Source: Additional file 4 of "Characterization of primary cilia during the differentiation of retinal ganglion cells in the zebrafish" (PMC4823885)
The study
The authors use live confocal and electron microscopy to describe primary cilia in the embryonic zebrafish retina while retinal ganglion cells (RGCs) form, and test what cilia do there by knocking down two cilia genes.

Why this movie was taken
It belongs to the descriptive, untreated part, following single young neurons. Cells from atoh7:gap-RFP/Arl13b-GFP double transgenic embryos were transplanted into unlabelled wild-type hosts, which were anaesthetised, mounted in agarose and imaged from about 30 hours post-fertilization. Magenta is membrane RFP, expressed in RGC progenitors and neuroblasts; green is Arl13b-GFP, a marker of the ciliary axoneme. Each frame is a 3D projection of a confocal stack (1 µm steps). Single panel, apical side up, basal side down. Asterisk: cell body of the neuroblast; pc and arrowhead: primary cilium; ax: axon. The printed clock (h:min) runs from 01:40 to 08:10; stacks were taken every 10 or 15 min. No scale is given for the movie.

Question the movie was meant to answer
Is a primary cilium visible in a differentiating RGC neuroblast, when and where, and how does the cell's shape change meanwhile?

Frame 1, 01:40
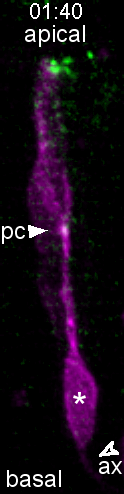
The retinal neuroepithelium is one layer of elongated cells spanning from the apical surface, at the future photoreceptor side, to the basal lamina. Progenitors carry a primary cilium at the apical end, where the basal body docks. In earlier zebrafish work, newborn RGCs translocate their soma basally, extend an axon from the basal side and withdraw their apical process, with the centrosome staying near its tip while the axon grows (PMC3087191). The experiment asks whether a cilium persists on that process.

This neuroblast is already well into differentiation. Its spindle-shaped soma lies basally, and a thin axon has emerged from its basal pole and turned along the basal side, so axon outgrowth precedes full loss of the apical process. That process is slender and bright up to the marked cilium, a short, dim Arl13b-GFP spot overlapping membrane RFP partway up. Above it, fainter membrane continues over the soma of a neighbour. The cilium may therefore sit at a retracting tip or along a process that still reaches further apically; the projection does not separate these.

The neighbour, with its soma further apical and a broad process reaching the apical surface, still looks like a progenitor or younger neuroblast. The brighter Arl13b-GFP spots there are probably cilia of this or other donor cells, since the host is unlabelled.

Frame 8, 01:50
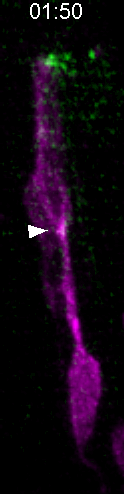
Over these ten minutes the neuroblast holds its position and keeps its bipolar form. The soma stays basal, its axon still leaves the basal pole as a thin, curved thread, and the cilium site stays at the same level beside the neighbour's soma. A finer membrane strand continues above that site and crosses the neighbour, so the end of the apical process cannot be located and no retraction can be read from this interval.

The Arl13b-GFP at the marked site is weaker and barely separable from the membrane RFP. This does not show the cilium disassembling: a short axoneme can fade when it tilts or falls between 1 µm optical sections, and the GFP background is grainy.

The lower process looks somewhat thicker and brighter in membrane RFP, and the soma's apical shoulder is rounder. Membrane or cytoplasm may be redistributing along the shaft, but a small tilt of the cell could look the same.

The neighbour still reaches the apical surface, where the Arl13b-GFP cluster persists, consistent with cilia on apically attached cells.

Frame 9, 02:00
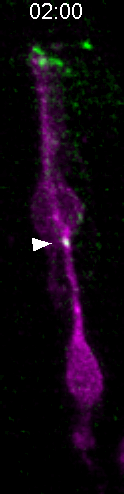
The neuroblast still carries its cilium: the Arl13b-GFP on the apical process is now a compact, bright spot overlapping membrane RFP. The fading at 01:50 was therefore probably a matter of axoneme orientation or optical sampling, and the brightening need not mean growth.

The stretch of process between cilium and soma has shortened from both ends. The cilium sits slightly more basally, while the soma has shifted apically and narrowed into a teardrop. A thin neck and a small swelling now separate the soma from the axon. The cell body is probably being repositioned, with membrane and cytoplasm left in the proximal axon, so the basal end remains mobile after axon outgrowth.

The membrane strand above the cilium still runs through the neighbour's soma. It fits a neuroblast process that continues apically past its cilium, but could also be a fold or edge of the neighbour. The neighbour's soma is rounder and slightly more basal, yet its process still reaches the apical surface, where Arl13b-GFP resolves into short, cilium-like rods.

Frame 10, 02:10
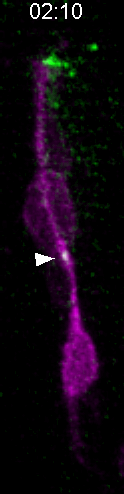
The neuroblast keeps shortening the stretch between cilium and soma. The Arl13b-GFP spot again lies more basally, while the soma has moved slightly apically and become a shorter, broader oval. The apical membrane cluster also shifts basally, so some of the cilium's displacement may be tissue drift, but the soma's opposite movement is not explained that way. The cell is probably contracting along its axis.

The swelling seen below the soma at 02:00 is gone, leaving a smooth, thin axon that still curves at its basal end. Its contents may have rejoined the soma or moved down the axon, so it was a transient bulge rather than a lasting deposit.

The cilium stays compact and bright at the marked site. Membrane RFP is thickened just above it and continues as a strand across the neighbour's soma. If that strand belongs to the neuroblast, its cilium sits along the process, not at its tip; overlap with the neighbour leaves this open. The neighbour remains apically extended, with clustered Arl13b-GFP at its end.

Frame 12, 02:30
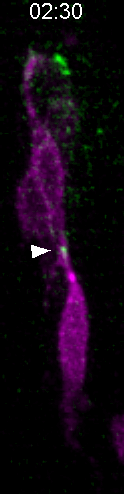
The neuroblast's soma is now moving apically toward a nearly stationary cilium, so the two no longer approach from both ends as they did earlier. The process below the cilium thickens first. The soma then moves into it and stretches into a slim spindle, leaving only a short neck. Cytoplasm and probably the nucleus are being drawn up the apical process, perhaps by cytoskeletal forces; a passive squeeze by unlabelled neighbours could also contribute. In other zebrafish work, RGC somata make slow, undirected position adjustments around the time they lose apical attachment, usually ending when the axon starts to grow (PMC5767219). Here the axon is already present.

Membrane RFP is concentrated in a bright spot at the neck, possibly folded membrane or a vesicle pool, while the proximal axon has become broader and fainter. The Arl13b-GFP stays compact, so the cilium persists while the soma changes shape.

The strand above the cilium dims by 02:30 but remains traceable through the neighbour's soma toward the brighter apical process, so retraction is still unproven. At the apical surface, that brighter process bends away from the Arl13b-GFP rods, revealing a fainter, rounded donor cell beneath them. Those cilia may therefore belong to a different donor cell from the brighter process.

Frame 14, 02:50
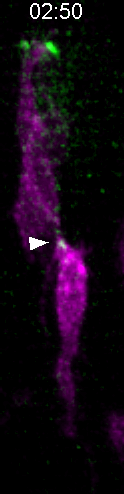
The neuroblast largely completes the apical shift begun earlier: its soma moves up to the cilium, which barely changes position. The neck fills first. The cell body then enters it, ending with a broad, blunt apical face while its basal end narrows into a thicker trailing process. Both ends of the soma shift apically, by more than the small drift of the whole tissue, so this is translocation rather than stretching. Pulling toward the centrosome at the ciliary base is possible, as is pushing from behind; neither is visible here.

The compact membrane-RFP spot at the neck spreads into several patches over the apical soma, suggesting that folded or stored membrane was taken up as the neck widened. Fine projections at the apical shoulder may be filopodia. Arl13b-GFP persists almost at the soma's apical pole, so the cilium endures through the move.

The neighbour elongates and its apical process broadens. A second Arl13b-GFP spot now lies at that process's end, probably its own cilium, supporting the idea that the brighter rods belong to another cell. A thin strand still leaves the neuroblast's ciliary site and crosses the neighbour, fading apically, so detachment of the process remains open.

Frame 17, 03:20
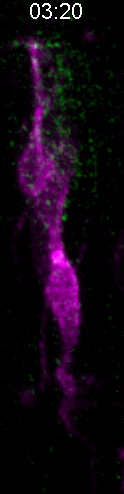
The neuroblast stops its apical advance and starts to reverse. The soma first rounds into a teardrop, with the cilium at its apical pole. The cilium then sits slightly more basally on the soma's shoulder, and the cell's bulk slides basally and elongates while the apical surface stays put. The proximal axon remains swollen, tapering into its thin curved thread.

A membrane strand runs from the soma's apical pole across the neighbour and, by 03:10, thickens into a broad process. The neuroblast probably therefore still has an apical process above its cilium, although an overlapping cell could supply it. The neighbour rounds up, and a separate thin strand beside the neuroblast may be its basal process.

The cilium is compact and bright at 03:00 and 03:10. At 03:20 the neuroblast's Arl13b-GFP spot is no longer distinct, leaving concentrated membrane RFP at its apical pole. The bright rod at the apical surface vanishes in the same stack, while membrane RFP is undiminished. Optical sampling may explain both losses; ciliary disassembly cannot yet be inferred.

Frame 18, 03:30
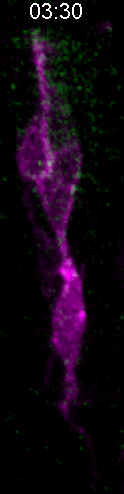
The neuroblast continues the basal return that began by 03:20. Its soma slides basally, and the apical end thins from a blunt shoulder into a tapered neck with the brightest membrane RFP at its base. The proximal axon shortens and narrows as the cell body approaches, so the soma probably moves into the swollen axon base while the thin, curved axon stays in place. With the earlier apical advance, this suggests position adjustment rather than one-way migration.

Membrane RFP runs without a gap from the neck into a broad, V-shaped membrane outline beside the neighbour's soma. This favours a retained apical process, but the outline could equally be a second cell's basal taper.

Faint Arl13b-GFP patches overlap the membrane RFP at the neck and just below it, but they do not exceed the grain elsewhere in the donor cells, so no cilium can be assigned at this time. A new membrane-RFP spot on the soma's flank could be a fold or vesicle cluster.

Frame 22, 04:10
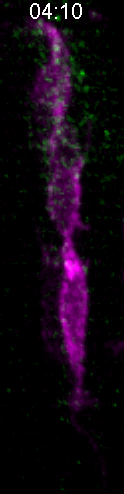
The neuroblast ends its basal return and then reverses again. The soma keeps sliding basally until about 03:50-04:00, having come back roughly half a soma length. By 04:10 its bulk has swung apically once more: cytoplasm fills the apical shoulder, and the soma changes from a broad oval into a slim, even spindle. The axon base and its thin, curved thread stay put, so the cell body shifts within an anchored cell. Membrane RFP stays concentrated just below the neck, its spots merging into larger patches, so stored or folded membrane may persist there.

Fine side processes appear where the axon begins, first on one side, then on both, and dwindle to short stubs by 04:10. They are probably exploratory basal filopodia, although passing donor axons could contribute.

No Arl13b-GFP spot on the soma or neck rises above the grain in these stacks, and no bright cilium shows at the apical surface either, so the neuroblast's cilium cannot be followed.

The rounded neighbour's soma moves apically, perhaps by interkinetic nuclear migration. It leaves behind a dim, hollow-looking cell outline, so the V-shaped membrane at 03:30 was probably this second cell's tapering body, which weakens the case for the neuroblast retaining an apical process.

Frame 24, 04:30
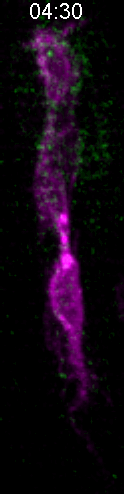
The neuroblast now concentrates membrane in an apical process. Between 04:10 and 04:30 the bright membrane RFP on its shoulder first spreads into the neck, then forms a chain of beads running apically along the edge of the dim second cell. This strengthens the case that the neuroblast still has an apical process, or has re-extended one. The beads could be vesicle clusters or folds, and their direction of transport is unknown.

Meanwhile the soma shortens and bulges to one side, and its basal part narrows into a thick trunk above the thin, still-curved axon. The nucleus and cytoplasm have probably shifted apically within a nearly stationary cell.

No Arl13b-GFP on the soma or neck exceeds the grain, including the pale patches between the beads, so no cilium can be assigned.

The neighbour's soma reaches the apical surface and rounds up with a small Arl13b-GFP spot near its end. That fits a progenitor completing apical nuclear migration; no division is visible.

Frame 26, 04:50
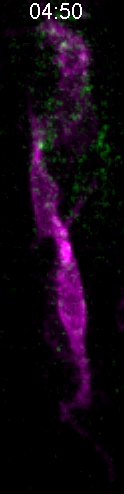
The neuroblast gathers its beaded membrane RFP into one elongated patch where soma meets neck, so the beads are not a steady stream moving apically. Its one-sided bulge smooths into a slim spindle with a broader neck, probably as cytoplasm is redistributed along a still-anchored cell. The axon keeps its curve, with a small foot-like kink at its base.

At 04:40 a short Arl13b-GFP streak with a brighter end lies along the neck, just apical to the membrane patch. It is the first signal above the grain there since 03:10 and could be the neuroblast's cilium, but it is modest and not distinct at 04:50.

The second cell, brighter now, changes more. Its apical process narrows at 04:40, and by 04:50 ends in a tapered, membrane-rich tip with only a faint thread above it, as if detaching or retracting. An Arl13b-GFP spot lies on this process and sits more basally, and is clearer, in the later stack, which would fit a cilium carried near a retracting tip.

The neuroblast's neck merges with this cell's basal edge, so either could own that process and spot. A thin oblique branch from the neck offers another possible path for the neuroblast's apical process, or may be a filopodium.

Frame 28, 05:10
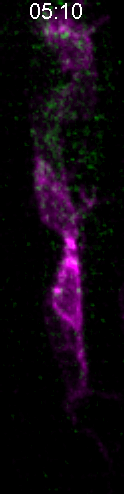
The neuroblast compacts its cell body. By 05:00 membrane RFP outlines a dim interior, probably the nucleus, and its basal edge becomes sharp as the trunk below thins. By 05:10 the soma is shorter and bulges to one side, while the thin trunk still links it to the curved axon. Cytoplasm has probably left the proximal axon, although the soma's centre moves little, so this is reshaping rather than translocation. The neck patch splits into beads and then two clusters, so this membrane keeps rearranging.

The oblique branch thickens and kinks by 05:00, then is shorter and almost separate from the neck by 05:10. That favours a transient filopodium over a lasting apical process. A fine sideways process also appears at the axon base.

The second cell's tip loses its thread, shifts basally and becomes blunter, supporting apical retraction. Its Arl13b-GFP thins to a faint sliver, then pale patches, so its cilium cannot be followed reliably. No neuroblast cilium is assignable either.

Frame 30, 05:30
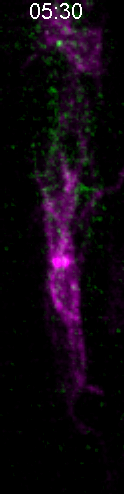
The neuroblast reverses its compaction without moving its soma. By 05:20 the one-sided bulge has smoothed into an oval and the trunk below has broadened; by 05:30 the soma is slimmer and tapers into that trunk. Cytoplasm has probably flowed back into the proximal axon, whose thread keeps its curve. The two membrane-RFP clusters at the neck merge, then lie side by side as the neck widens, so this pool seems to rearrange with the constriction. Overlap with the second cell's base could also add width.

The second cell's blunt apical end becomes two-pronged, then one prong thickens and reaches apically. Its retraction has therefore paused or partly reversed, with the end actively protruding. The oblique branch is longer again and bends sideways, so I called it transient too soon; its owner remains unclear.

A compact Arl13b-GFP spot, probably a cilium, sharpens in the apical neighbour. A faint streak beside the prong barely exceeds background, and the neuroblast's cilium remains unassignable.

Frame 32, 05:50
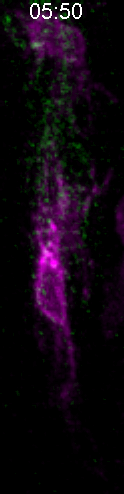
The neuroblast rounds its cell body off from the trunk again, without moving it. Its basal edge becomes a sharp, oblique membrane line around a dim interior, probably the nucleus, while the trunk below thins. This resembles 05:00, so the proximal axon probably fills and empties repeatedly while the soma stays anchored. The side process at the axon base shrinks by 05:40 and is gone by 05:50, as expected of a filopodium.

The paired membrane-RFP clusters at the neck line up along the cell axis, then break into patches with a bead further apically. This again suggests a mobile membrane pool, possibly vesicles, with no proven direction of transport.

The second cell's prongs collapse into a broad, blunt end by 05:40, so the apical reach at 05:30 was not sustained; by 05:50 several faint strands extend apically instead, and could be new protrusions or overlapping processes. The oblique branch thickens, then thins and forks.

The apical neighbour's compact Arl13b-GFP spot becomes a diffuse patch by 05:50, perhaps through sampling. No neuroblast cilium stands out.

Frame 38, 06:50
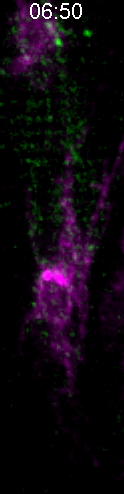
The neuroblast rounds up while keeping its place: by 06:30 its soma is a short, blunt-ended body, and by 06:50 its basal end has broadened again above the still-curved axon. The neck's membrane-RFP pool first lies along the cell axis, then turns into a cap across the soma's apical face from 06:20. The neck has probably been absorbed, which weakens my case for a retained apical process.

A probable cilium becomes distinguishable again at this cap. Arl13b-GFP forms a short oblique streak beside it at 06:30 and a compact spot on it at 06:40, both above the grain elsewhere in the donor cells, after nothing distinct at 06:10 or 06:20. It is again not distinct at 06:50, so sampling or tilt still hides it in some stacks.

The second cell changes from a broad, blunt body into a tent shape, then a slim apical process, while its bulk shifts basally beside the neuroblast. Its earlier retraction was therefore not final. The oblique branch lengthens apically into a long, thin process, too persistent for the transient filopodium I suggested; its owner is still unclear.

The apical neighbour's compact Arl13b-GFP spot returns at 06:00 and recurs through 06:50, so its blurring at 05:50 was probably a sampling loss.

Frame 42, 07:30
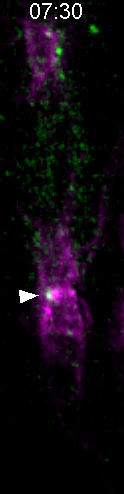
The neuroblast again shows a distinguishable primary cilium, now at the apical face of its soma. Arl13b-GFP caps the membrane-RFP pool at 07:00, is indistinct at 07:10, forms a short streak on the pool's apical edge at 07:20 and is a compact, bright spot beside it by 07:30. The gaps therefore probably reflect sampling or tilt, although brief disassembly is not excluded. The pool's repeated closeness to the cilium suggests Golgi or endosomal membrane gathered near the centrosome, which is unlabelled here.

The soma rounds around a dim, probably nuclear interior, squares off, then blurs basally as the pool breaks into separate spots. It shifts only slightly basally, and its axon remains, so it is probably settling rather than migrating.

The second cell's slim apical process broadens at its base; a thread links it to the apical neighbour by 07:20, then mostly fades as the cell becomes blunt. That thread could be either cell's process. No separate apical process is identifiable on the neuroblast.

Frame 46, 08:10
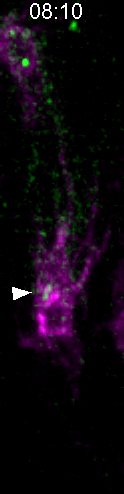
The neuroblast keeps its cilium at the apical side of a now stationary soma, so the organelle is present late in this differentiation sequence, well after axon outgrowth. Arl13b-GFP blurs into the membrane-RFP pool at 07:40, caps its apical edge at 07:50, is compact and bright at 08:00, then lies as a dimmer, oblique streak beside it at 08:10. An axoneme tilting into the projection plane would give that streak without growing. Pool and cilium reshape together, which fits membrane traffic near the centrosome.

From 08:00 the soma compacts around a sharply outlined dim interior, probably the nucleus, and membrane RFP then brightens along one flank. A short side process appears at its base, while the trunk and axon become faint; sampling or bleaching could explain this, so I do not infer axon retraction.

The blunt second cell re-extends a tapered process and thread toward the apical neighbour, and the oblique branch splits into several dynamic strands. Ownership stays unresolved, so the neuroblast's apical detachment remains unproven.

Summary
A newborn RGC must settle basally, extend an axon and remodel its apical process, keeping or rebuilding a cilium meanwhile. At 01:40 this neuroblast already had a basal soma, an axon and a slender apical process carrying Arl13b-GFP, with fainter membrane continuing above the cilium. From 02:00 to 03:00 its soma moved apically by about one soma length until it met the cilium. It slid back by about half that until 04:00, swung apically again by 04:10–04:40, and then mostly reshaped in place, while the proximal axon thickened and thinned repeatedly. The thin axon kept its curve through much of this, so it was probably anchored. From 04:10 to 05:50 a membrane-RFP pool at the neck repeatedly beaded and merged. After 06:20 this pool capped the rounding soma, and from 06:30 a probable cilium was again distinguishable there in most stacks. By 08:10 fine branches rose from the soma region, while the axon had become too faint to follow. A nearby cell repeatedly withdrew and re-extended its apical process. Overlap with it leaves the neuroblast's own apical detachment unproven.

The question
The movie answers this partly. A cilium is visible early on the apical process (marked 01:40–03:10; clear from 02:00) and late at the soma's apical side (marked 07:20–08:10; probable from 06:30). It is therefore present after axon outgrowth, never at the axon. It first moved a short way basally along the process, by 02:10; the soma then came up to it, and the neck was lost later. Between 03:20 and 06:20 no signal rises clearly above the grain, except a possible streak on the neck at 04:40. The bright apical rods of other cells vanish in the same stack at 03:20, so sampling may explain the loss, but temporary disassembly with reassembly remains possible. Two other neuroblasts filmed in this study also go through long intervals with no cilium marked before one is marked at the soma's apical side. The cell changes from a long bipolar form to a compact soma with apical branches. Whether the cilium sat at the tip of a retracting process is unresolved; in another of the study's movies the cilium moves basally along a process whose tip is still apical, which would fit the strand above the cilium here.

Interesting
1. The soma moved apically and back (02:00–04:00), then apically again, while the axon persisted. In other zebrafish work such fine positioning usually ends when axons start to grow (PMC5767219), so axon formation may not fix soma position. I am fairly confident of the movement, not of its cause. Labelling nuclei, centrosomes and myosin, then acutely inhibiting myosin or microtubules, would separate pulling, pushing and passive squeezing.

2. The membrane-RFP pool stayed near the neck, then reshaped beside the cilium (06:30–08:10). It could be Golgi or endosomal membrane supplying the cilium or new processes; Golgi, centrosome and cilium all lie in the apical process of young RGCs (PMC5767219). A similar pairing appears in the study's movie of early dendrite growth. The proximity is clear late on, but the pool's identity is a guess. Golgi, Rab11 and centrin markers would test it, as would repeating this in cilia-gene knockdowns.

3. Oblique branches lengthened after 06:00 and split by 08:10. They could be early dendrites from the apical side, near the cilium, or processes of another cell. Zebrafish RGC dendrites first project both apically and basally and become apically biased later (PMC2988773), so the late side process at the soma's base could also be one. My confidence is low because ownership is unclear. Sparser or multicolour labelling, followed until dendrites reach the inner plexiform layer, would decide.

